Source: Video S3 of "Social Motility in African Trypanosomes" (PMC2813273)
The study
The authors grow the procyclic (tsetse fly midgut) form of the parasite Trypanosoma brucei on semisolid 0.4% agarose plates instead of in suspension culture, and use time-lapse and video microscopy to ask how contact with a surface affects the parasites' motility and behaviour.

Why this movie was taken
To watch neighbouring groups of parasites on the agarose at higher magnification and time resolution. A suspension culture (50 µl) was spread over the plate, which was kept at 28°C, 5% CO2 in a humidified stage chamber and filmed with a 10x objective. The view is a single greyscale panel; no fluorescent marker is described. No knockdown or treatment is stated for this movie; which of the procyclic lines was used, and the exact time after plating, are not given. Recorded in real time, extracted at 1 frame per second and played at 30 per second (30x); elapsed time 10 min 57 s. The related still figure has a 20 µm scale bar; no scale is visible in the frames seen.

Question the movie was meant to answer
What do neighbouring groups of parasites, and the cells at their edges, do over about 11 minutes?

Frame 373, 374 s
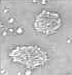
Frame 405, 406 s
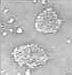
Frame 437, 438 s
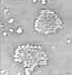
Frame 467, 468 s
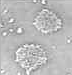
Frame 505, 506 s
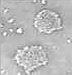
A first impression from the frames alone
A body that lay still for six minutes starts changing only when a living community touches it. Seen: the body keeps its form from 0 s until an arm meets it at about 368 s. It then swells, forks at 438 s, narrows and curls, and lies within the community outline by 506 s. The body beside it does not change. Inference: stranded parasites may be viable but unable to swim in too little fluid, and contact may re-wet or recruit them. That would let a community collect isolated cells. Caveats: arriving cells curling over a passive object would look similar, and a bright tip near the original site at 657 s leaves it possible that the body never dispersed.

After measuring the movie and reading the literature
Touched parasite clump breaks up; recruitment already published
In one movie, two of two motionless objects touched by a moving trypanosome colony lost their shape, while ten of eleven untouched ones kept theirs; this looks like the recruitment of neighbouring cells that the paper already reports, and why the cells lie still was not tested.

First, what could not be tested. No label, viability marker, fluid-edge image or inert control exists here, so whether this body is alive, and why it lies still, remain unknown.

What is seen is a contact-linked loss of form in two objects. A bright body at the lower edge of the field kept its shape to frame 365, changed at 367 when an arm of the merged community reached it, partly recovered at 385-389 and 417, and changed lastingly from about 427-439. A thin curve above it changed on contact at about frame 141. So 2 of 2 touched objects lost their form, while 10 of 11 untouched ones kept correlation of at least 0.96. The eleventh, faint and in the corner, drifted to 0.80-0.93 without contact, so 'only when touched' is not strictly shown. The first reader's timing and neighbour comparison hold; the steady swelling does not.

The body was not found displaced nearby, and its core fell below its earlier minimum. But a bright tip remained, as bright as the left rim and brighter than four other rim windows. Complete dispersal is therefore not proved.

Video S2 resolves single cells and shows one such event: a still outside group changes at frame 99, as a scout reaches it, and is drawn in. The same movie gives cautions. A round dot was covered and reappeared unchanged, and a scout at or very near the group at frame 61 had no visible effect. In Video S1, spots kept their place less often where a community passed, but counts hardly fell and segmentation is coarse.

The best account is ordinary recruitment of neighbouring cells, about 70%. A passive object dragged or broken up by arriving cells stays at about 25%. Recruitment is the source paper's own result: scouts make contact, a pseudopod extends, and external parasites are taken in. Its Fig. S1 contains this body, unmarked. What is left as new is one further, unresolved example.

The re-wetting idea lost ground on checking. Fluid confinement on this gel is published. Yet in Video S5 isolated cells come and go off the community: only 174 of 359 spot-observations had a spot within 3 px one frame later, although others stayed parked for many frames. The paper states that such cells are not physically restrained. A general inability to swim is therefore contradicted, and for this body it is untested. Touching isolated clusters with a cell-free droplet, with beads and dead cells as controls, would decide it; a limited search found no such test.

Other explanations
1) Passive object covered, dragged or broken up by arriving cells (about 25%). For: partial reversal after first contact, bright core to about frame 431, residual bright tip; in S2 a round dot is covered and reappears unchanged (0.92 at frame 68). Against: simple overlay should let the form return, and by frame 655 it has not; displacement nearby is not detected, but dragging or break-up is not excluded. 2) Re-wetting frees cells that cannot swim for lack of fluid: one possible mechanism inside recruitment, about 15%. For: stillness before contact; cells on this gel swim in a thin fluid layer and are stopped by its border. Against: in S5 isolated cells appear, move and leave off the community: only 174 of 359 spot-observations have a spot within 3 px one frame (about 10 min) later, though others park for many frames (simple nearest-spot test, identities not tracked). The paper says edge cells 'are not physically restrained'. In S2 at frame 61 a scout reaches or nearly reaches the group with no change (0.98 at 61 and 68). 3) Entrainment by beating cells or chemical signalling: not separable from re-wetting here. 4) Drift, focus, codec or splice: under 2%; neighbouring bodies are steady in the same frames.

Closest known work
Nearest: PMC2813273, the source paper (opened). Same: still outside cells are contacted and recruited, shown at higher resolution in Fig. 2 and Video S2. Left as new: only that this particular unmarked body (and one thin curve) in Video S3 goes through it, with timing. PMC7987620 (opened, parts): cells on 0.4% agarose are confined to a thin fluid layer, stop at its border, and tips can pinch off drops; no freeing of an isolated body in the passages read. PMC13489481 (opened, parts): models the liquid boundary as sites made passable by cell collisions; not stranded-cell recruitment. PMC10482365 (opened, parts): review crediting the 2010 paper. PMC4683075 and PMC11653114 (opened; no relevant passage found). PMC9429929 (search abstract only): one bacterium's wetting agent lets another swarm; an analogy.

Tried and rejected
First S1 segmentation enclosed halos round every spot and was discarded; a check is kept as weak support only. Drift and duplicate frames were excluded. The S2 dot's correlation of 0.86 near frame 300 suggested survival, but the frames show a streak-like cell and no clear dot. Searching for the displaced body found no match above the interior control. The idea that the leftover bright tip is just a rim was only partly borne out: one of five other rim windows is as bright. S4 has no suitable isolated cluster.

